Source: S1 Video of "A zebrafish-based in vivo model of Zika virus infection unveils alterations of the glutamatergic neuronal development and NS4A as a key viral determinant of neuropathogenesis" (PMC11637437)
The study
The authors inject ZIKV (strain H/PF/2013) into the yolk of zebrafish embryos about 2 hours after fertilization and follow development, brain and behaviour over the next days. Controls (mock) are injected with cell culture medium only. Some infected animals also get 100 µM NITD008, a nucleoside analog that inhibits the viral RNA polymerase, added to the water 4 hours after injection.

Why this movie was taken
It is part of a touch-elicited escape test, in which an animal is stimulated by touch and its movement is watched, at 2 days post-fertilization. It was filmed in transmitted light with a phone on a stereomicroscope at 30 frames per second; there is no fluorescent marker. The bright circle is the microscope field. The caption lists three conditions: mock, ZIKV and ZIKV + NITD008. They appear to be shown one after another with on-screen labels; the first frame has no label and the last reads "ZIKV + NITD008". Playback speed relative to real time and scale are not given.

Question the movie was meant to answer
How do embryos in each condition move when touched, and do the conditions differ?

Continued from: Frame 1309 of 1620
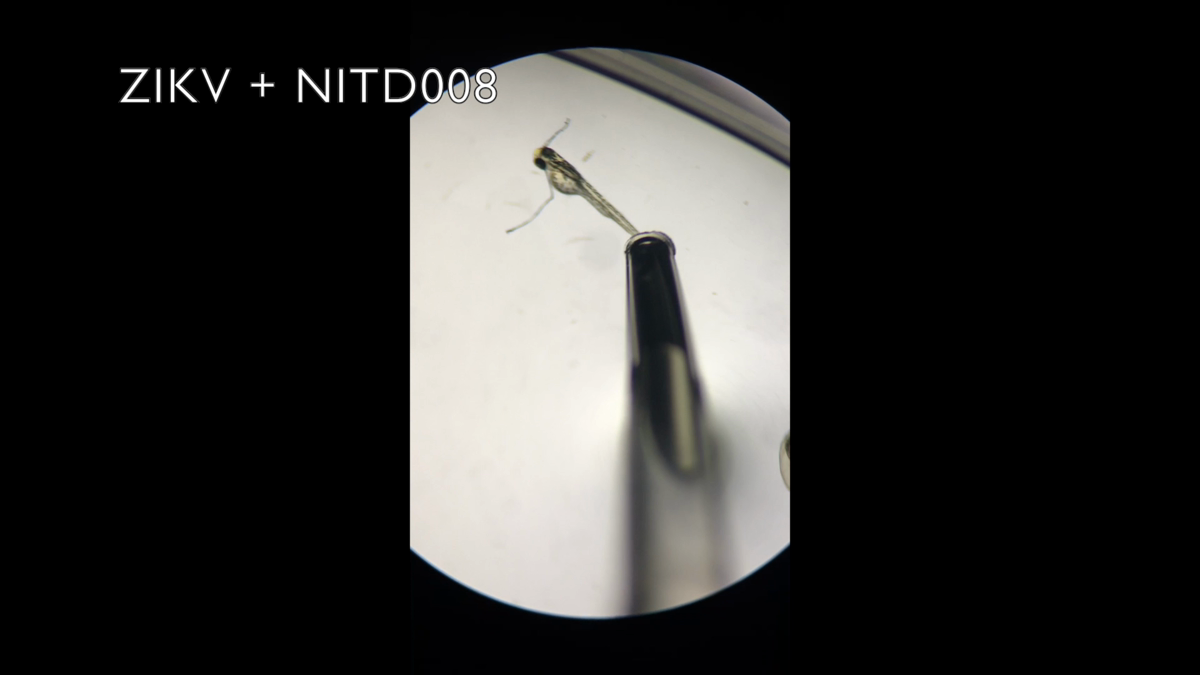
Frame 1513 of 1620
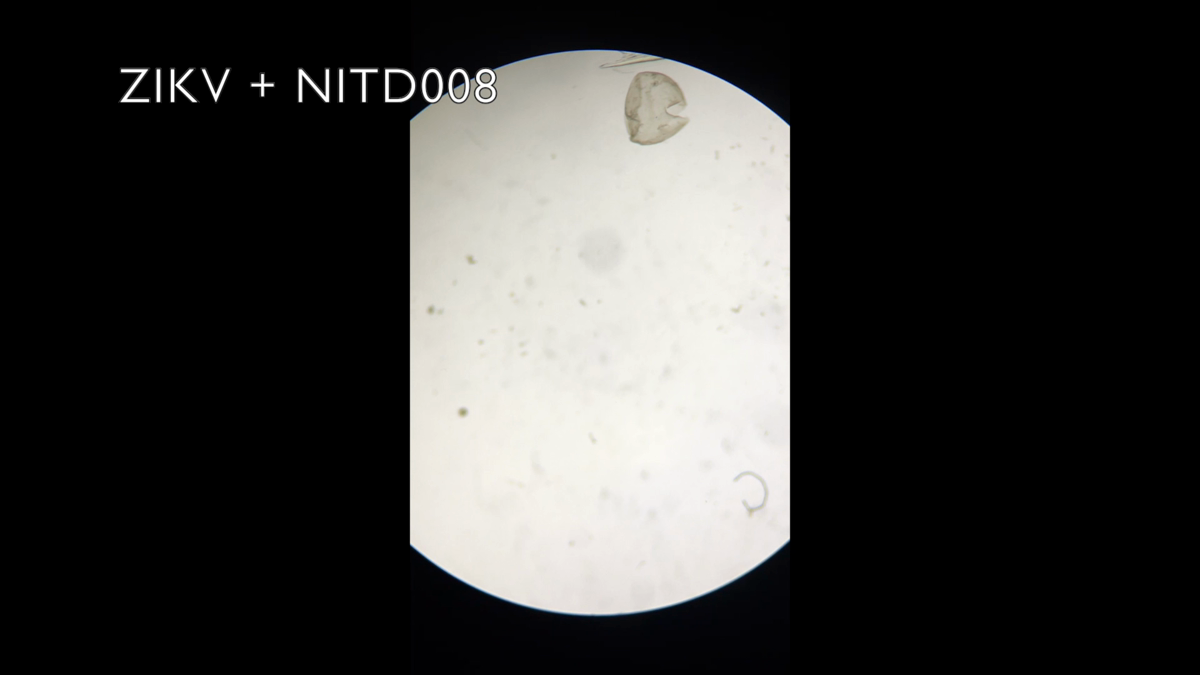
The ZIKV + NITD008 embryo escapes while the probe is against its tail, the first good evidence of a touch response in this group. The earlier pass did not trigger it: the tip withdraws and the tail is still there, straight and at rest. The probe then returns and pushes the tail, swinging the trunk to a new angle. The fish stays in that pushed position for nearly 1 s if playback is real time. Then, within 3 frames, it darts headfirst out of the field, away from the probe, which rules out removal by the probe.

Tail Rohon-Beard input, spinal drive and a straight trunk appear sufficient for thrust, more like mock than the circling ZIKV fish. The delay is longer than in the first mock fish, which left within about 0.3 s of being pushed, but contact force was not controlled, so this does not show reduced sensitivity. The kinked filament stays behind, so it was not firmly attached.

The dish is then moved, showing a torn, empty chorion and, at the field edge, what looks like the tail of a fish that cannot yet be identified.

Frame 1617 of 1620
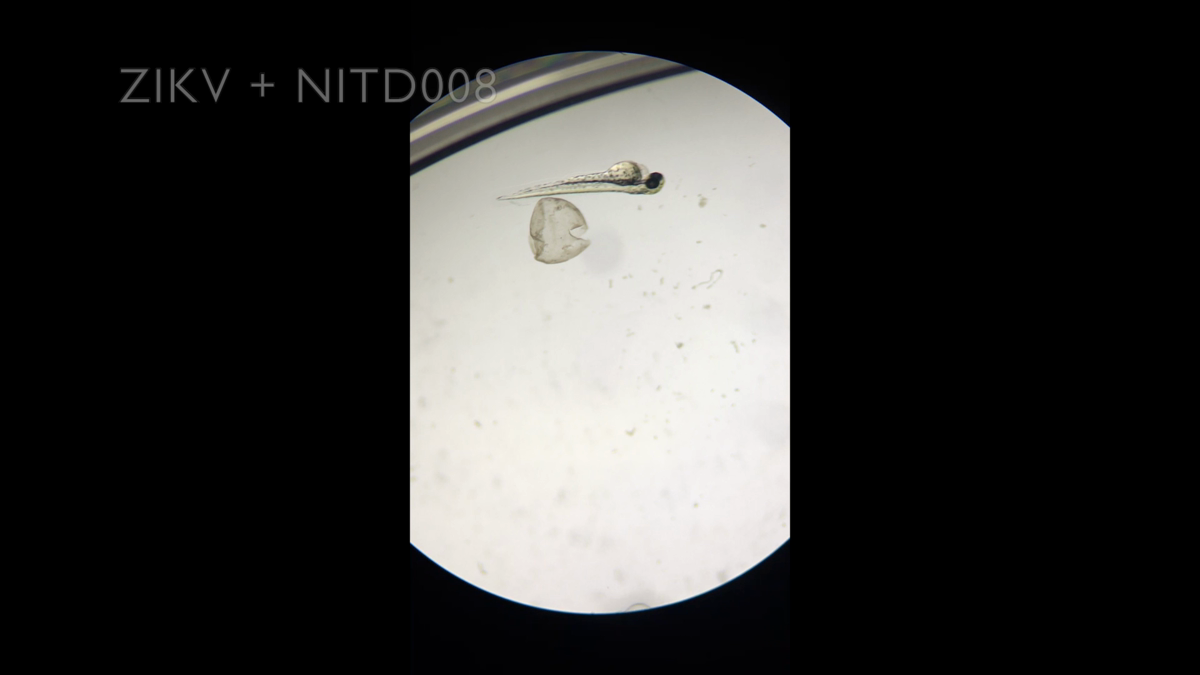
A ZIKV + NITD008 embryo is at rest, its axial muscle relaxed. The dish brings a hatched fish with a straight body fully into view near the wall. For about 69 frames (2.3 s if playback is real time) it holds still while the light, empty chorion beside it drifts slightly. It could be the touched embryo, the one that left earlier, or a third, so swim distance stays unknown.

The clear bulge between yolk and head is probably the pericardial space, perhaps mildly swollen, so the clear rim on the first ZIKV fish is weak evidence of a virus effect.

Overall, mock and treated fish had nearly straight bodies and swam away headfirst, while both ZIKV fish that swam had bent bodies and circled almost on the spot, one of them for about six turns. The virus-injected animals shown are therefore not paralysed; they fail to turn muscle force into travel. That fits replication-dependent damage, but a few selected animals cannot separate neural, muscular, balance and axial causes.

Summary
In other work, touch excites sensory neurons, which recruit hindbrain and spinal circuits; alternating muscle contraction then drives escape. Only the resulting movement is visible here (times assume real-time playback; every third frame was examined).

The nearly straight mock embryos rested until the probe reached a tail, then bent and swam away: one at about 6.3-6.6 s, two crossed fish together at 15.2-15.4 s (about 1.4 body lengths in 0.1 s), and one along the wall at 17.6 s. The first probably stopped within a second.

The first ZIKV embryo, with a kinked tail, started at 19 s and circled in one direction for about 3 s, making about six turns but ending less than a body length away. A second, comma-shaped embryo spun through a full turn plus about 60° at 29.9-31.2 s, almost on the spot. Motor output and muscle therefore still worked.

The ZIKV + NITD008 embryos were nearly straight. One swam off at 38.6 s with no probe in view; another was pushed at the tail from about 45.2 s and darted away at 46.2 s. A straight fish rested at the end.

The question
Mostly answered for these few animals. Mock embryos swam away headfirst after tail touch (frames 193, 457, 529). ZIKV embryos swam but circled without travelling (574-664, 898-937), and their bodies stayed bent at rest (664-688, 777). Treated embryos were straight and swam away (1162, 1387), more like mock. The direction fits damage dependent on viral replication.

No probe was seen touching a ZIKV animal in this movie; the first circling began as the dish jerked, the second with no visible stimulus. Reduced touch sensitivity is therefore untested. The few, possibly selected animals give no response rates.

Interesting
1. Both ZIKV embryos turned muscle activity into rotation. A bent body could steer them, or drive could be stronger on one side, or balance could be lost. I am confident of the circling, unsure which explanation holds. Compare straight and curved infected siblings by high-speed video with motor-nerve recordings on both sides, and check the otoliths.

2. The second ZIKV embryo stayed curved toward its yolk through rest, spinning and dish handling. In the paper's 3-day movie (S2 Video) the three ZIKV larvae in view also have curved bodies or curled tails, so the curve is not unique to this fish. Straightening may have failed, for example through Reissner fibre signalling [PMC6089837]. I am fairly sure of the fixed curve, unsure of the cause. Measure curvature under anaesthesia across many embryos, and image notochord, Reissner fibre and virus.

3. A treated embryo stayed under a pushing probe for nearly 1 s before leaving, and a mock embryo waited at least 0.4 s under an overlapping probe, whereas the first mock fish left within about 0.3 s of being pushed. Variable touch force could mimic a group difference. Confidence is low, since contact depth is unknown. Use calibrated filaments, blinded scoring and sensory-neuron calcium imaging, including uninfected fish given NITD008.

